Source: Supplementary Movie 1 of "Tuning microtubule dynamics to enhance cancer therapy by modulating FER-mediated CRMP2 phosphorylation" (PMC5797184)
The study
The authors work with purified proteins, ovarian cancer cells and mouse xenografts to ask whether the microtubule-associated protein CRMP2, and its phosphorylation by the tyrosine kinase FER, affects microtubules and the response to paclitaxel.

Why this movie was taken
It is one of three matching in vitro movies: no CRMP2 named (this one), CRMP2, and FER-phosphorylated CRMP2. This one appears to be the tubulin-only control, though the methods do not describe that control separately. There are no cells. Rhodamine-labelled GMPCPP microtubule seeds (10% labelled) are held in a flow cell coated with anti-α-tubulin antibody, and 7.5 µM pig-brain tubulin (50% rhodamine-labelled) is added with GTP. Single-channel TIRF microscopy, 150× objective, shown in greyscale; the signal is rhodamine-tubulin. Single small panel, 46 frames. The methods state one image every 5 s for 5 min; whether this file keeps that spacing is not stated. No clock or scale bar is seen in the frames supplied. The paper does not identify the round bright spots.

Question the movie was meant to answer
Does the length of individual microtubules change over time without added CRMP2, and if so, how fast?

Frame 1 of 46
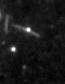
The system is microtubule assembly reduced to its essentials: purified tubulin, GTP and stable seeds, with no cell and apparently no CRMP2. GMPCPP, a GTP analogue that hydrolyses very slowly, keeps the seeds from falling apart, while antibody against α-tubulin tethers them to the glass. Free αβ-tubulin carrying GTP can add to the seed ends, generally faster at the plus end than at the minus end. From other work, GTP is hydrolysed after incorporation; a cap of GTP-tubulin protects the growing end, and its loss triggers rapid shortening (catastrophe). At 7.5 µM, pig-brain tubulin typically extends seeds only slowly, so this movie should set the baseline rate for judging CRMP2 and its FER-phosphorylated form.

At the start, two microtubules lie on the surface: a short, straight one, and a longer, slightly bent one running obliquely toward it. The longer polymer fades at the end nearer its neighbour, perhaps because that tip is tapered or sits slightly above the TIRF field. Seed and new lattice cannot be told apart here, although the more heavily labelled new tubulin should be brighter. The intense spot on the longer microtubule and the isolated one may be rhodamine-tubulin aggregates; their identity is unknown. A single frame cannot show polarity or growth.

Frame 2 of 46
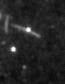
Neither microtubule clearly gains or loses tubulin over this single step. The longer one may reach very slightly further at the end away from its neighbour, but the shift is about the size of the blur at its tip, and the whole field is a little brighter, which alone can make a faint tip look longer. Its other end still fades out gradually, and the short microtubule keeps its length.

This is what slow assembly would predict. In other work, plus ends at this tubulin concentration add roughly 0.5–1 µm per minute, so 5 s, if that spacing holds, would add only about 40–80 nm, or 5–10 dimers per protofilament, well below optical resolution. Rapid shortening, typically ten or more times faster, should have been easier to see, so neither polymer appears to be in catastrophe. The bright spot on the longer microtubule stays put, making it a useful reference for following both ends.

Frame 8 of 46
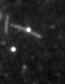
Net tubulin addition is still barely detectable, so neither microtubule has started obvious elongation or rapid shortening. Relative to its bright spot, the longer polymer's far end reaches only about a quarter of a blur width further out than in frame 2. The end facing its neighbour looks better defined, with some flicker, because its faint outer stretch has brightened in place. That suggests a flexible or weakly tethered tip settling into the TIRF field, although added dimers could contribute. The short microtubule is essentially unchanged.

If frames are 5 s apart, the rate quoted earlier predicts about 0.25–0.5 µm of plus-end growth here, roughly a blur width or more; these ends therefore appear slower. In other work, seeds need enough free tubulin to start growing, and 7.5 µM can lie near that threshold, depending on temperature and tubulin activity. Stable GMPCPP ends elongating very slowly, or not yet elongating, would both fit.

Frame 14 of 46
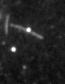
The longer microtubule is now clearly elongating by adding tubulin at the end away from its neighbour. Measured from its bright spot, that tip moves outward little by little, without a sustained pause or retreat, for a total of about half a blur width. The spot stays in place, so the polymer is not simply sliding. This rules out the earlier option that this end was not yet elongating, and suggests its small early advances were real growth.

The opposite end keeps brightening in place rather than advancing at a steady pace, so it may still be settling closer to the glass. Such asymmetry suggests that the growing tip is the plus end, where dimers add faster, although polarity is not marked and some slow addition at the other end is possible. If a blur width is about 0.25–0.3 µm and frames are 5 s apart, growth is just under 0.3 µm per minute. That is slow but plausible: in other work, GTP-tubulin at 5 µM extended GMPCPP seeds at 5.4 nm per second, or about 0.3 µm per minute (PMC5587665). Steady gain without shortening fits a GTP-tubulin cap being renewed at the tip. The short microtubule shows no extension beyond its blur.

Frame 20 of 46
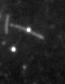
The longer microtubule keeps adding tubulin at its presumed plus end, but more slowly. Measured from its stationary bright spot, that tip gains roughly a quarter of a blur width, in small outward steps through about frame 19 and with no clear gain in the last one. If frames are 5 s apart, this is nearly 0.15 µm per minute, half the earlier pace. The slowing exceeds the frame-to-frame scatter in tip position, so it probably reflects a real change at the tip.

Such a net rate would be only about four dimers per second across the whole tip. In other work, growth with GTP fluctuates more than growth with GMPCPP, and modelling attributes this to GDP-tubulin briefly exposed at the end, which slows further addition (PMC9064298). Chance variation in dimer binding and loss would also fit. The absence of any rapid retreat suggests that the GTP-tubulin cap still holds.

The end facing the neighbour stays in place, which supports the polarity guess, and the short microtubule shows no lasting length change. Its ends, like that one, show no measurable growth.

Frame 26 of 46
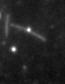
The short microtubule is probably beginning to elongate, while the longer one resumes growth at its presumed plus end. The short polymer's end nearer the isolated bright spot advances, slips back within the blur around frames 24–25, and by frame 26 stands roughly 0.4 blur widths further out; its opposite end shows no matching retreat, so it has lengthened rather than slid. The longer microtubule barely gains until about frame 23, then jumps forward, for a total of about 0.6 blur widths relative to its bright spot. At 5 s per frame, these average very roughly 0.2 and 0.35 µm per minute.

Both tips draw on the same tubulin pool yet advance at different moments, so the pace probably reflects chance binding and loss at each tip more than changing tubulin supply. Delayed growth of the short polymer also fits slow seed initiation, and its one-sided gain suggests, without proving, a plus end. The polymers look dimmer along their length, probably from bleaching or focus, but neither shows catastrophe.

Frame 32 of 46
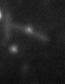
Both microtubules keep adding tubulin at their presumed plus ends. Through frame 31, while the tips can still be located, the longer polymer gains roughly two-thirds of a blur width relative to its bright spot, and the short one extends more, by nearly a blur width toward the isolated spot. Their opposite ends show no clear gain, which strengthens the polarity guess. At 5 s per frame, the longer polymer grows at about 0.45 µm per minute and the short one at very roughly 0.6, so the short polymer's late start led to continued elongation rather than a brief fluctuation.

The abrupt fading in frame 32 is not depolymerization: both polymers and the separate spots dim and spread together, as expected from lost focus. Catastrophe would instead shorten a polymer from its tip. This also favours focus over bleaching for at least part of the recent dimming. No tip visibly retreats before the blur, so the GTP-tubulin caps probably still hold; growth in the last step cannot be measured.

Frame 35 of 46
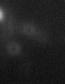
Neither microtubule shows evidence of disassembly, but tubulin addition can no longer be measured. Through frame 34 the longer polymer still reaches about as far beyond its bright spot as before, and any slight outward spread of its tip is within the widening blur. GMPCPP seed resists catastrophe, but the GTP-grown extension, about 0.6–0.7 µm by frame 31, would not: in other work brain microtubules shorten at about 40 µm per minute (PMC4933209), enough to remove all of it within one 5 s step. The GTP-tubulin cap therefore probably held at least until then. The short polymer is too diffuse to locate either end.

By frame 35 both polymers are faint haze and the isolated spot has opened into a ring, the signature of a small source well out of focus; bleaching or tubulin loss would not do this. Haze still lies along the longer polymer's course, so it probably persists. At the recent pace, 15 s would add only about 0.1 µm, so continued growth and a pause cannot be separated until focus returns.

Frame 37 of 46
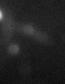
The longer microtubule has survived the loss of focus: an oblique band re-forms along its old course in frame 36 and persists in frame 37, too soon and in too similar a place to be a newly assembled polymer. The isolated spot contracts from a ring to a filled disc over the same step, so the recovering signal reflects partial refocusing rather than a burst of tubulin addition. The short microtubule still cannot be traced with confidence.

The band also extends well past where the longer polymer's outer arm ended at the start of the movie, and its reach resembles that of the pre-blur polymer seen out of focus. Most of its GTP-grown lattice therefore seems to be still present, which argues against a complete catastrophe down to the seed. The growing tip itself cannot yet be placed precisely, so growth, a pause or a small loss all remain possible.

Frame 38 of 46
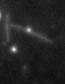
Both microtubules have come through the focus loss intact. The longer one is again a continuous, slightly bent polymer running through its bright spot, and the short one, untraceable a frame ago, reappears along its full course. The separate spot sharpens from a disc to a compact point in the same step, so the sudden recovery is optical, not rapid tubulin assembly.

The longer polymer's presumed plus end lies roughly seven blur widths beyond its spot, slightly further than before the blur, and the short one's growing end has also come closer to the isolated spot. The GTP-grown extensions therefore appear to be retained and probably kept lengthening unseen. Regrowing a lost 0.6–0.7 µm at the pre-blur pace would take well over a minute, far longer than the roughly 30 s of blur, so this argues against an unseen complete catastrophe and favours GTP-tubulin caps that held. A brief partial loss cannot be excluded, because no tip could be placed during the blur. The faint outer taper may be uneven protofilament ends, a flexible tip lifting from the glass, or residual defocus.

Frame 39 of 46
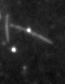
Neither microtubule shows growth or shortening that can be separated from the return of focus over this step; the sharper view shows that both kept their GTP-grown extensions through the blur. The longer polymer's presumed plus end is a little over seven blur widths beyond its bright spot. The short polymer's growing end holds its place. This strengthens the case against complete loss of either extension, though brief, partial shortening followed by regrowth could have been missed. The separate spots brighten and tighten together with both polymers, so the extra signal is recovered focus, not new tubulin. Some of the outer taper in frame 38 was therefore defocus, but the longer polymer's tip still fades out over about twice the distance it did early on, so uneven protofilament ends or a flexible tip rising in the TIRF field remain possible.

Most of the longer polymer's outer arm looks somewhat brighter than the side facing its neighbour. More heavily labelled new lattice could contribute, but no sharp seed boundary is visible, and differences in height within the TIRF field could look the same. A few hundredths of a micrometre of growth per 5 s would be undetectable here, so slow assembly and a pause both remain possible.

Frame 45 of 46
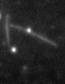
Both microtubules are elongating again by adding tubulin at their presumed plus ends, which settles frame 39's choice between slow assembly and a pause. Measured from its stationary spot, the longer polymer's tip moves out by about one and a half blur widths, with a larger first step and then uneven gains. The short one's growing end extends by roughly half a blur width toward the isolated spot, with more scatter. The opposite ends stay put, so neither polymer has simply slid. Both lengthen while the polymers and spots dim, so brightness cannot explain the gain.

At 5 s per frame, the longer polymer averages about 0.8 µm per minute, nearly twice its pace before the blur, and the short one very roughly 0.3, slower than just before it. A change in tubulin supply or temperature should affect both tips alike, so the opposite shifts more probably reflect events at each tip, plus tip-location error. With no sustained retreat, the GTP-tubulin caps probably hold. The newest lattice is dimmer than that behind it, not brighter, weakening frame 39's suggestion that heavier labelling explained the brighter outer arm.

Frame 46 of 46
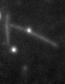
Tubulin addition can barely be resolved in this last step. The longer polymer's presumed plus end lies perhaps a quarter of a blur width further from the bright spot, about what its recent pace predicts but near the scatter of the measurement. The short one's growing end is fainter but not shorter, and the slightly closer approach of the two polymers is within the flicker seen there before. Nothing here indicates a pause or loss.

Taken together, tubulin without named CRMP2 elongates these polymers slowly and mainly from one end. From first frame to last, the longer one gains roughly 1.3–1.6 µm, or about 0.4 µm per minute at 5 s per frame. If the 46 frames instead span the full 5 min, rates fall by about a quarter. I saw no catastrophe, so the GTP-tubulin caps probably kept pace with hydrolysis, but two polymers over a few minutes, with focus lost for part of that time, cannot establish a catastrophe frequency. Any CRMP2 effect needs comparison across many microtubules.

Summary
GTP-tubulin assembles onto stable GMPCPP seeds faster than it is lost, so both microtubules lengthen, mainly from one end. At 5 s per frame, the longer one grew little at first, then lengthened measurably at its presumed plus end by frame 14 (65 s), slowed until about frame 23 (110 s), and then sped up. The short one began measurable elongation later, between frames 20 and 28 (95–135 s). Focus was lost in frames 32–37 (155–180 s). Both growing tips were further out in frames 38–39 than before the blur, so assembly probably continued unseen. Both kept growing to frame 45, and the last step was too small to measure surely.

Overall, the longer polymer's outer arm became roughly 2.4 times as long, and the short polymer about 1.6–1.7 times its starting length. I saw no catastrophe. From other work, net growth of this kind reflects dimer binding that slightly exceeds loss, with a protective GTP-tubulin cap; neither the cap nor GTP hydrolysis is visible here.

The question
Yes, length changes: without named CRMP2, both microtubules grow slowly. Frames 1, 14, 31, 39 and 46 show this best, and the stationary spot rules out simple sliding of the longer polymer. If the blur is 0.25–0.3 µm wide and frames are 5 s apart, the longer polymer gained about 1.3–1.6 µm, averaging 0.4 µm per minute, and the short one about 0.8–1.0 µm, or 0.2–0.25 µm per minute. In other work, 5 µM tubulin extended GMPCPP seeds at about 0.3 µm per minute (PMC5587665), so this is a plausible baseline.

The movie answers clearly that growth occurs, but only partly how fast. It lacks a clock and scale bar, follows two polymers and loses focus. One polymer in the matching CRMP2 movie advances about twice as far over the same number of frames, if the scale is the same, but single polymers cannot show whether CRMP2 or FER phosphorylation changes the rate.

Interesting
First, the longer polymer's growing tip sped up: about 0.2 µm per minute to frame 23, about 0.4 to frame 31, and about 0.8 after frame 38. The short one instead grew fastest around frames 26–31 and slower after frame 38. Chamber warming or uneven frame spacing should speed both, so changes at each tip are likelier, such as loss of a local constraint or the growth fluctuations that other work attributes to GDP-tubulin exposed at the end (PMC9064298). My confidence is moderate, because the short tip lies near the isolated spot; kymographs of many polymers with time stamps and logged temperature would test it.

Second, the newly grown lattice is no brighter than the older part, although the stated labelling, 10% in seeds and 50% in added tubulin, predicts a marked step. Perhaps the polymers already carried grown lattice in frame 1, the extension sits higher in the TIRF field, or labelling differed from the description. The tip's longer taper after frame 38 fits an untethered end rising from the glass or uneven protofilaments. Separately coloured seeds would show where growth began.

Third, the short polymer ends up slightly bent, its growing portion angled toward the isolated spot. An untethered extension may flex while antibody holds the seed, or the lattice may be curved. The bend is fairly clear, its cause unknown.

Fourth, the longer polymer's opposite end comes to meet its neighbour. Its faint last stretch brightens in place over roughly the first 15 frames, with little outward movement afterward. A flexible tip settling into the TIRF field explains this best, but a fraction of a blur width of slow minus-end growth is possible. Polarity-marked seeds and sub-pixel tip tracking would distinguish them.

